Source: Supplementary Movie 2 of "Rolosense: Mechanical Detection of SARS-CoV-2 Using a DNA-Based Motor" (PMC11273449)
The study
The authors build a cell-free virus sensor from micrometre-sized beads coated with DNA legs, placed on a gold chip coated with complementary RNA. The enzyme RNaseH cuts the RNA bound to DNA, which is the fuel for bead motion. Beads and chip also carry aptamers, short DNAs chosen to bind a given virus.

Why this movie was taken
It is one condition of a test with two bead types in one tube: 5 µm silica beads with an influenza A aptamer and 6 µm polystyrene beads with a SARS-CoV-2 spike aptamer. The chip carries both aptamers. Here the beads were first incubated for 30 min with influenza A virus only (10^10 copies/mL), then RNaseH was added. Bright field, single panel; the types are told apart by size and contrast. Coloured marks and lines are tracking overlays; their colour code is not stated for this movie. Clock in min:s, 00:00 to 30:00, 5 s per frame. Scale bar length not stated.

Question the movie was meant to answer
How does each bead type behave on the chip over 30 min after exposure to this virus?

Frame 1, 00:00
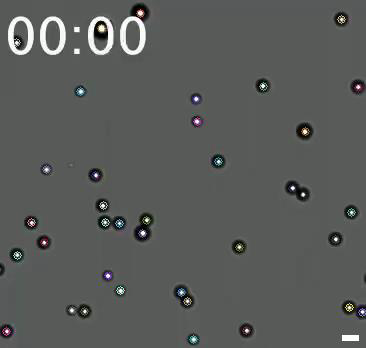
Each bead is a synthetic motor: hundreds of DNA legs probably pair with complementary RNA on the gold chip and hold the bead down. RNaseH cuts only RNA paired to DNA, so it frees the legs underneath and leaves spent RNA behind. The freed legs then bind fresh RNA alongside, and the bead rolls away from its own used track, a burnt-bridge mechanism fuelled by RNA cleavage rather than by a conventional motor protein.

The aptamers add a brake. A virion carries many copies of its surface proteins, so one particle can bind bead and chip aptamers together, forming a bridge that cleavage cannot cut. With influenza A alone present, specific recognition should stall the silica beads and leave the spike-aptamer polystyrene beads rolling; that is the prediction to test.

At time zero the beads lie scattered across the chip, mostly single, with a few touching pairs. Small beads with thin dark rims are probably silica, and larger ones with heavy rims probably polystyrene, which refracts light more strongly. No bead has a trail yet, so this frame cannot separate moving from stalled beads. Virions, about 100 nm across, are not resolved here, so any bridging must be inferred from motion.

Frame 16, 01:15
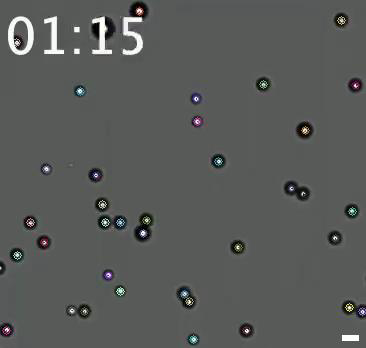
Some of the larger, heavy-rimmed beads, probably the polystyrene spike-aptamer motors, have begun to creep. RNaseH is presumably now cutting the RNA beneath them and letting their legs step onto fresh fuel. The clearest movers are a touching pair low on the chip, which shifts together in one steady direction, and a single bead near the opposite edge; each covers only about a fifth of a bead diameter in 75 s. Neighbours do not share one direction, which argues against stage drift or flow. A bead free of the surface would diffuse much farther, so these are still held by many legs.

The small, thin-rimmed beads, probably the influenza-aptamer silica, barely move. That fits virion bridges holding them, but it is not yet proof: several larger beads are equally still, perhaps because their legs have not turned over enough or because they stick nonspecifically. The contrast between types is only beginning to show.

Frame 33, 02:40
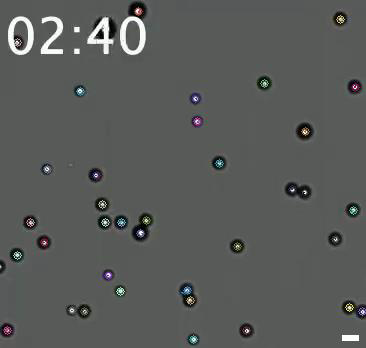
More of the heavy-rimmed beads, probably the spike-aptamer polystyrene motors, are now rolling, so their DNA legs are presumably turning over faster than anything holds them down. The quickest, in the touching pair low on the chip, has moved steadily by about a third of a bead diameter, while its partner followed only part of the way. They no longer shift together as they did earlier, so each bead probably draws on its own patch of RNA. Another pair slowly pivots, as expected if its two motors pull in different directions. Several single beads creep along different headings, still arguing against drift.

The small, thin-rimmed beads, probably influenza-aptamer silica, stay essentially fixed. This strengthens the case for virion bridging, but many heavy-rimmed beads are also still. Rim darkness falls into two clear groups, eight thin-rimmed and about 29 heavy-rimmed beads, so the still dark ones are more likely polystyrene motors that are stuck or slow to start than silica I have failed to recognise.

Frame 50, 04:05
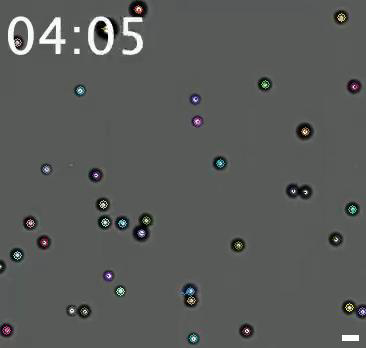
The polystyrene motors, judged by their heavy rims, keep rolling, but slowly and unevenly. The fastest bead in the low touching pair advances about another quarter of its diameter, mostly in the second half of the interval, and now has a short track behind it. A slow spell followed by an advance would fit a few lingering leg-RNA duplexes holding the bead until RNaseH cuts them, though nonspecific sticking could do the same. It keeps its heading, as expected if its spent track discourages return. The other pair keeps pivoting, and a few single dark beads creep by about a tenth of a diameter, several in the same direction. Stationary neighbours rule out stage drift as the cause.

The small, thin-rimmed beads, probably influenza-aptamer silica, remain within jitter of their positions. That is consistent with virion bridges holding them, but with most heavy-rimmed beads also barely moving, the two types are not yet cleanly separated.

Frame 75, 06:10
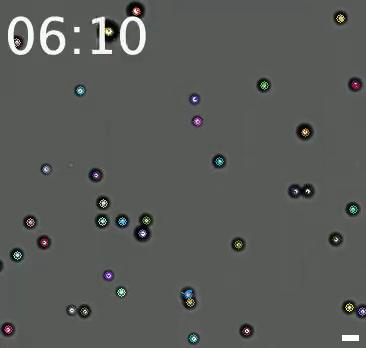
The heavy-rimmed beads, probably spike-aptamer polystyrene, keep creeping, and more of them now take part, as expected if RNaseH is still freeing their legs. One bead in the central cluster and the bead at the top edge advance by roughly a fifth to a quarter of a diameter, on different headings. The touching pair on the right now travels sideways nearly as a unit, with little pivoting.

The low pair is the surprise: after about 40 s almost still, its leading bead turns back and moves onto its partner, covering about a third of a diameter. Their centres end only about 0.7 of a bead diameter apart, too close for two equal beads both resting on the chip, so one is probably riding up on the other. Its return need not mean rolling back over spent RNA; contact with the partner can carry it.

Most small, thin-rimmed beads, probably influenza-aptamer silica, stay fixed, though one may have crept slightly. Virion bridging remains the likeliest brake, but some heavy-rimmed beads are equally still, so the separation is incomplete.

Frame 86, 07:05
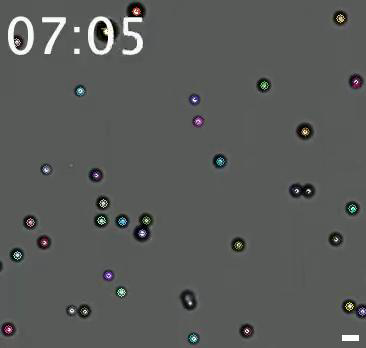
The heavy-rimmed beads, probably the spike-aptamer polystyrene motors, keep creeping where RNaseH is presumably freeing their legs, still slowly and on separate headings. The bead near the upper right edge gains about a quarter of a diameter, nearly all of it in the first half of the interval. The touching pair on the right inches on together in the same sideways direction.

The low pair closes up further into one elongated outline, and tracking of both beads stops. Their centres now lie only about half a bead diameter apart, which strengthens the case that one bead is climbing onto the other. A perched bead meets its partner's legs instead of the RNA, so this pair is now a poor guide to motor behaviour.

Nearly all the small, thin-rimmed beads, probably influenza-aptamer silica, stay fixed, consistent with virion bridges. One of them creeps slightly, so its hold may be incomplete. Many heavy-rimmed beads also remain still, so the types differ only in part.

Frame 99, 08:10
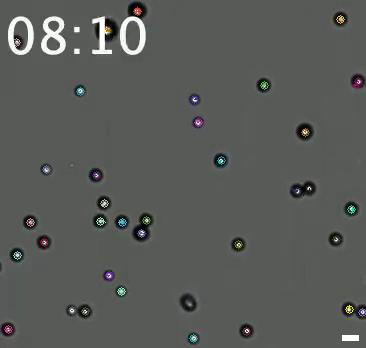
The heavy-rimmed beads, probably spike-aptamer polystyrene, still creep in short bursts, as expected if each waits on RNaseH to clear the last duplexes holding its legs. A bead near the lower right edge sits almost still at first, then advances about a fifth of a diameter alongside its neighbour and stops again. The bead near the upper right edge gains a similar amount, but on a new heading.

The touching pair on the right stops travelling as a unit: one bead swings around its nearly fixed partner by about a fifth of a diameter, mostly by 07:40. The partner is probably anchored by uncut duplexes or nonspecific contacts.

The low pair's outline keeps shortening toward a single disc, strengthening the case that one bead is riding up onto the other. A stacked bead would lose its RNA fuel, since its partner carries DNA legs.

Nearly all the small, thin-rimmed beads, probably influenza-aptamer silica, stay fixed, consistent with virion bridges, but many heavier-rimmed beads barely move either.

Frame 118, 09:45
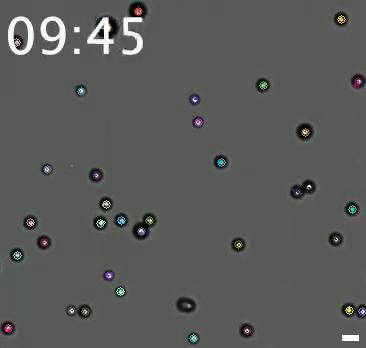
The heavy-rimmed beads, probably the spike-aptamer polystyrene motors, still advance in small bursts, and contacts between beads now shape much of the motion. In the central cluster, one bead holds still until about 09:15, then swings about a quarter of a diameter around its larger neighbour while staying in touch, as if its last holding duplexes had been cut but the neighbour still constrained it. The bead above creeps more gradually away from the cluster. The right-hand pair keeps pivoting in the same sense, now with both beads moving.

The low pair's outline becomes nearly round by 08:40, then lengthens again along a different axis. The upper bead probably passed over its partner and now leans to another side, so stacking was not an end state. If the lower bead rolls, a partner stuck to it would be tipped along.

Small, thin-rimmed beads, probably influenza-aptamer silica, shift by no more than about a tenth of a diameter, still consistent with virion bridges. Several heavy-rimmed beads are just as still.

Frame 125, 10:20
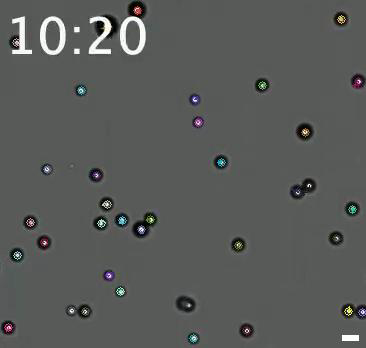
The heavy-rimmed beads, probably spike-aptamer polystyrene, make one of their busier short stretches, because several step almost together. Within about 10 s around 09:55, the large central-cluster bead and its touching neighbour both shift by about a seventh of a diameter, and one bead of the right-hand pair swings about a tenth farther around its nearly fixed partner. Each then mostly stays put, as expected if a few duplexes are cut at once and new ones form where the bead lands.

The two touching beads probably moved as a unit. The pair across the chip stepped the same way at the same moment, so a brief flow or jolt nudging loosely held beads is possible too; still neighbours rule out stage drift, and a bead at the lower right edge steps the other way. The low pair stays elongated and tilts slightly.

The small, thin-rimmed beads, probably influenza-aptamer silica, do not move measurably, not even at this moment. That fits virion bridges, though many heavy-rimmed beads also ignored it.

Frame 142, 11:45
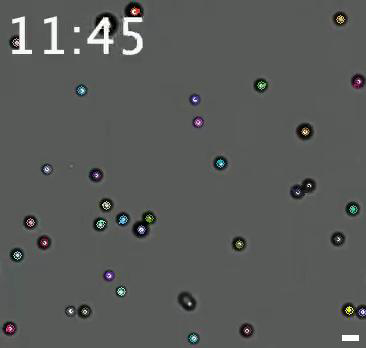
The heavy-rimmed beads, probably spike-aptamer polystyrene, keep creeping, presumably as RNaseH goes on freeing enough legs for them to step. The top-edge bead advances about a quarter of a diameter, mostly after 11:00, while several others gain roughly a tenth to a sixth. Their headings now clearly diverge, with some central-cluster neighbours moving in opposite senses, which argues against a sustained flow and favours each bead following its own local fuel. The right-hand pair stops pivoting, so whatever anchors it now holds both beads.

The low pair's long axis swings steeper and its outline lengthens, as if the upper bead is slipping farther down its partner's side. That is probably rocking under gravity or contact forces rather than fuelled rolling.

Most small, thin-rimmed beads, probably influenza-aptamer silica, stay fixed, as virion bridges would predict. One beside a darker neighbour backs away by about a tenth of a diameter, so a loose hold is possible. Several heavy-rimmed beads remain equally still.

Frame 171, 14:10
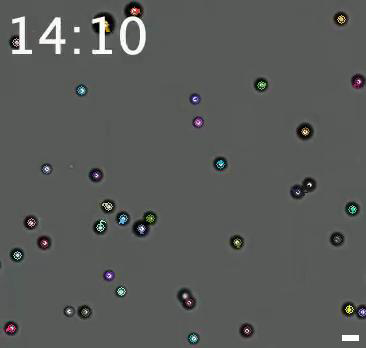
The heavy-rimmed beads, probably the spike-aptamer polystyrene motors, keep creeping, as expected if RNaseH is still freeing their legs. In the central cluster, one bead gains about a quarter of a diameter fairly steadily and now has a short hooked trail, so its heading has turned; the bead above creeps sideways. A single bead to the right of the cluster covers about a fifth of a diameter in another direction.

The bead touching the large cluster member swings back, then outward again after 13:00, ending near its start. That looks more like rocking on loose tethers or contacts than sustained burnt-bridge rolling.

The low pair opens from one outline into two overlapping beads, and tracking resumes. One stays blurred, so it is probably still raised on its partner and sliding down.

Most small, thin-rimmed beads, probably influenza-aptamer silica, remain fixed, consistent with virion bridges. The exception beside its darker neighbour backs away by a further tenth or more of a diameter, strengthening the case for incomplete bridging there.

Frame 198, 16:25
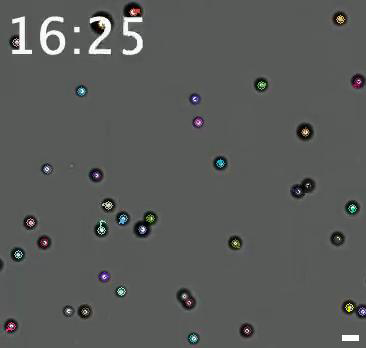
The clearest event is on the side expected to be held: a small, thin-rimmed bead below the central cluster, probably influenza-aptamer silica, breaks loose. It sits still until about 15:30, then shifts by roughly two fifths of its diameter in one direction, in two quick steps ending near 15:50 and 16:10. A long hold followed by steps would fit a few virion bridges letting go, or clusters of leg-RNA duplexes being cut, after which its legs can reach fresh RNA. Misclassification is also possible, though its rim is among the thinnest. The other small beads remain fixed, so the brake still seems to hold most of them.

The heavy-rimmed beads, probably spike-aptamer polystyrene, keep creeping at their earlier pace. The cluster bead with the hooked trail gains about a quarter of a diameter, extending away from its used track. In the right-hand pair, a slight gap closes and the centres return to about touching distance. The low pair stays overlapped.

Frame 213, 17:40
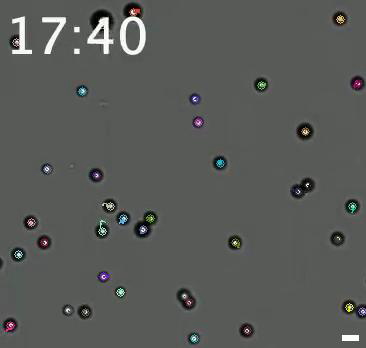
The small bead that broke loose below the central cluster slows sharply: it now creeps on in the same direction by less than a tenth of its diameter, and its small neighbour shifts about as little. The quick part of its escape was therefore brief. Remaining virion bridges, or fresh leg-RNA duplexes formed where it landed, probably restrain it again without fully stopping it. The other small, thin-rimmed beads, probably influenza-aptamer silica, stay nearly fixed.

Some heavy-rimmed beads, probably spike-aptamer polystyrene, creep on by about a tenth of a diameter. The cluster bead with the hooked trail, the one above it and one near the right edge all extend away from their tracks, as expected if RNaseH spends the RNA behind them. The upper right bead instead moves back beside its own trail by about a sixth of a diameter, so uncut fuel or loose tethering may remain there.

The right-hand pair stays at touching distance. Many heavy-rimmed beads also stay still, so bridging remains unproven.

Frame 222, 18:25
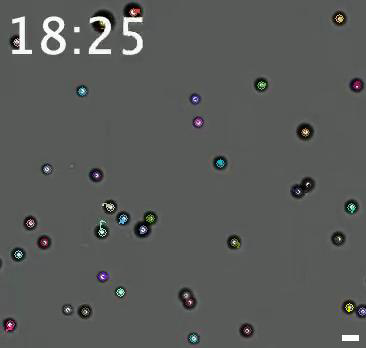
The heavy-rimmed beads, probably spike-aptamer polystyrene, creep at their usual slow pace: over 45 s most gain about a tenth of a diameter or less, because many leg-RNA duplexes probably still hold each one and RNaseH only occasionally clears enough for a step. The cluster bead with the hooked trail edges a little farther from its used track. The upper right bead continues its return by about a fifth of a diameter, nearly all in one quick step just after 18:00, so its doubling back was not a single fluctuation; spared fuel or loose tethering there remains likely.

In the low pair, the blurred upper bead shifts by somewhat less over its nearly fixed partner, more likely rocking than fuelled rolling.

The small, thin-rimmed beads, probably influenza-aptamer silica, stay put. The one that broke loose creeps on by about a tenth of its diameter in its escape direction, so its hold is still partial. With so little travel by either type in this short interval, it adds little evidence for virion bridging.

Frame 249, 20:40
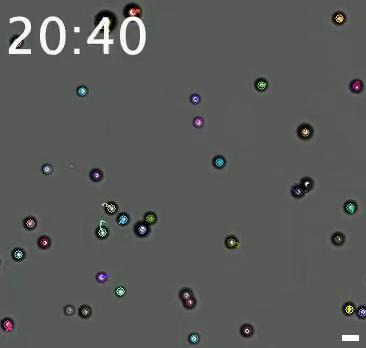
The heavy-rimmed beads, probably the spike-aptamer polystyrene motors, creep on at much the same average pace, presumably as RNaseH keeps cutting the RNA under their legs. The single bead right of the central cluster gains about a fifth of a diameter, leaving its track behind it, as burnt-bridge rolling predicts. The bead in the lower left corner moves about as far. One near the lower right edge shifts by about a fifth on a different heading by 19:30, then slips partly back. These differing headings and the still neighbours again argue against flow or drift.

The small bead beside its darker neighbour, probably influenza-aptamer silica, now turns back toward it by about a sixth of its diameter, gradually. Return suggests wandering on loose tethers or unspent RNA, with incomplete virion bridging. The small bead that broke loose creeps on by about a tenth, so its recapture is not firm. Most other small beads stay fixed, but so do several heavy-rimmed ones.

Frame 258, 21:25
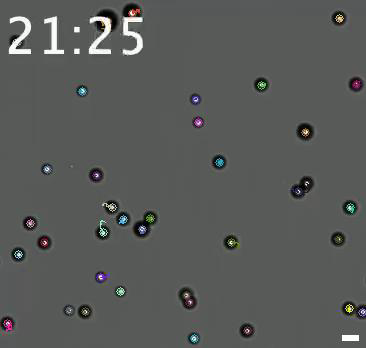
The heavy-rimmed beads, probably spike-aptamer polystyrene, continue at about their average rate, which is low: in 45 s most gain about a tenth of a diameter or less, as if many leg-RNA duplexes still hold each one between rare RNaseH-driven releases. The clearest mover is the upper right bead, which sits nearly still until about 21:05, then shifts by about a sixth of a diameter back over its own recorded track. Fully spent RNA should offer its legs no fuel, so spared RNA or loose tethering there remains likelier than clean burnt-bridge rolling. The single bead right of the central cluster edges onward slightly along its earlier heading.

The small bead that broke loose, probably influenza-aptamer silica, creeps on by about a tenth in the same direction, so its hold still looks partial. The small bead beside its darker neighbour stops its return. The other small beads stay fixed, consistent with virion bridges, but with so many heavy-rimmed beads also still, this interval barely separates the types.

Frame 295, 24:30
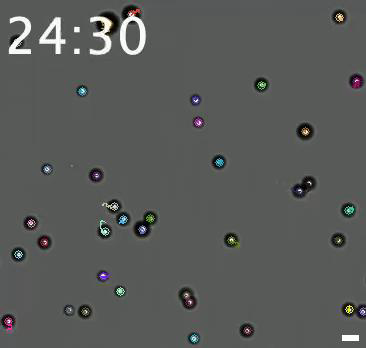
The bead that broke loose below the central cluster, probably influenza-aptamer silica, reverses: it moves gradually back over its recorded track by about a quarter of its diameter, mostly by 24:00. Fully spent RNA would not draw it back, so it is probably wandering on a few loose tethers or reaching spared fuel. This weakens my reading of its escape as the start of sustained, fuelled rolling.

The heavy-rimmed beads, probably spike-aptamer polystyrene, creep on, presumably as RNaseH keeps freeing legs. Two beads at the right edge gain roughly a quarter of a diameter in nearly opposite directions, one steadily, the other mainly after 22:25. The lower left bead covers about a fifth, while both cluster beads with trails edge onward. The right-hand pair, still for several minutes, shifts sideways again from about 22:00, both beads moving the same way by roughly a tenth to a fifth of a diameter, so its anchor was not permanent. The differing headings across the chip favour local fuel use over flow.

The other small, thin-rimmed beads stay fixed, consistent with virion bridging, but several heavy-rimmed beads do too, so nonspecific sticking remains possible.

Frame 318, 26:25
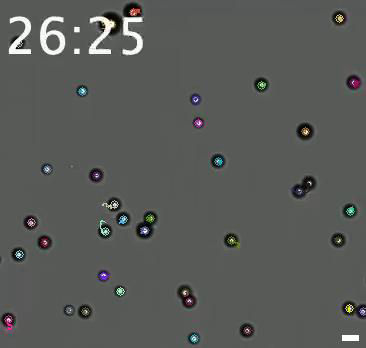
The heavy-rimmed beads, probably spike-aptamer polystyrene, are still creeping late in the run, so RNaseH is presumably still finding RNA under their legs. The upper bead at the right edge moves inward by about a quarter of a diameter, and the top-edge bead covers a similar distance the opposite way. The large cluster bead stays put until about 25:30, then gains roughly a fifth of a diameter, as if its last holding duplexes had been cut. The right-hand pair is nearly still again.

In the low pair, the bead nearer the cluster shifts by about a fifth of a diameter between 25:35 and 26:00, so the overlap shrinks and the centres move apart. It is probably slipping farther off its partner, so fuelled rolling need not be involved.

The small bead that broke loose, probably influenza-aptamer silica, nearly ends its return, and the other small beads stay almost fixed. This late difference modestly favours virion bridging, but several heavy-rimmed beads are equally still, so nonspecific sticking is not excluded.

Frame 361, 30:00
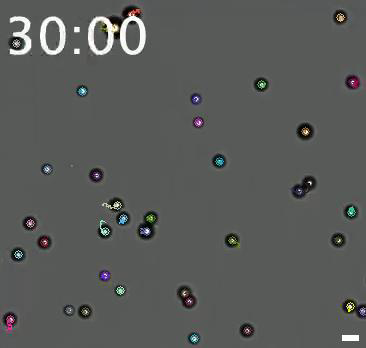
The heavy-rimmed beads, probably spike-aptamer polystyrene, are still creeping when the run ends, but at only about half their pace in the first minutes; RNaseH activity or the RNA within reach is presumably falling without being exhausted. The large bead near the top edge shifts by about a quarter of its diameter toward its neighbour, which keeps leaving its own track behind; the two draw closer. The upper cluster bead gains about a fifth more away from its used track. The right-hand and low pairs stay put.

The small bead that broke loose, probably influenza-aptamer silica, wanders again by about a tenth of a diameter; the other small beads remain within about a tenth.

Over 30 min the farthest movers end about one bead diameter away, near 6 µm, or roughly 0.2 µm per minute; motors of this design are reported to exceed 1 µm per minute (PMC11273450). Most small beads never leave their own outline, as virion bridges predict, but many heavy-rimmed beads do not either. The movie supports specific stalling only modestly; nonspecific sticking, weak RNaseH activity or a few misclassified beads remain possible.

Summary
Each bead is a synthetic motor. Its DNA legs pair with RNA on the gold chip, RNaseH cuts that paired RNA, and the freed legs bind fresh RNA alongside, so the bead rolls off its spent track. Virions carrying many copies of a surface protein should bridge matching aptamers on bead and chip, a brake that RNaseH cannot cut.

From 01:15, some heavy-rimmed beads, probably spike-aptamer polystyrene, crept in small steps on differing headings, which argues against drift. Individual beads paused and stepped, but the group had no clear slow phases; its average pace fell to about half by the end. Touching pairs pivoted. In the low pair one bead rode up on the other from about 06:10, the outline was nearly round by 08:40, and two overlapping beads reopened by 14:10. Most small, thin-rimmed beads, probably influenza-aptamer silica, stayed fixed. One broke loose after 15:30, slowed by 17:40, and partly retraced its path by 24:30. By 30:00 the farthest movers had a net shift of about one bead diameter, roughly 6 µm.

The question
The movie answers this partly. After influenza A exposure, none of the eight thin-rimmed beads, probably influenza-aptamer silica, ends more than about a third of a diameter from its start, and most end within a quarter, as virion bridges predict (compare 00:00 with 30:00). About twelve of 26 measurable heavy-rimmed beads end more than a third of a diameter away. The upper central-cluster bead, the lower left bead, one bead of the right-hand pair and the large bead near the top edge each shift by about one diameter. Roughly ten heavy-rimmed beads hardly move, however, so the groups overlap and the typical difference is small.

Companion movies of the same test help, though their conditions are only inferred from file order. In one, presumably without virus, both groups roam by a median of roughly four fifths of a diameter. In another, presumably with SARS-CoV-2, the heavy-rimmed beads stay fixed while several thin-rimmed ones travel more than a diameter. Against these, the stillness of the thin-rimmed beads here is marked and fits specific stalling, but the heavy-rimmed beads are slowed too. Bead identity is inferred from appearance and virions are not resolved, so this movie alone cannot prove that influenza A caused the stalling.

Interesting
1. One small bead held still, shifted about two fifths of a diameter in two steps after 15:30, then partly returned by 24:30. If it is silica, its bridges may have been few or reversible. Confidence is low, because it could be held only by duplexes. Fluorescently labelled beads and virions, with virus dose varied, would test this.

2. Heavy-rimmed beads differ widely: some travel a diameter while others never leave their outline. Patchy RNA, uneven leg density or some nonspecific virus binding could explain this. I am confident of the variation, not its cause. Labelled RNA, imaged beneath movers and stalled beads with and without virus, would reveal depletion or patchiness.

3. Touching beads pivot, and one low-pair bead probably climbed on its partner (06:10–14:10). Contacts may redirect or stall motors, or virions may link beads through shared aptamers. Overlap is clear; virion linkage is speculative. Sparser beads, no-virus controls and confocal imaging would separate these.

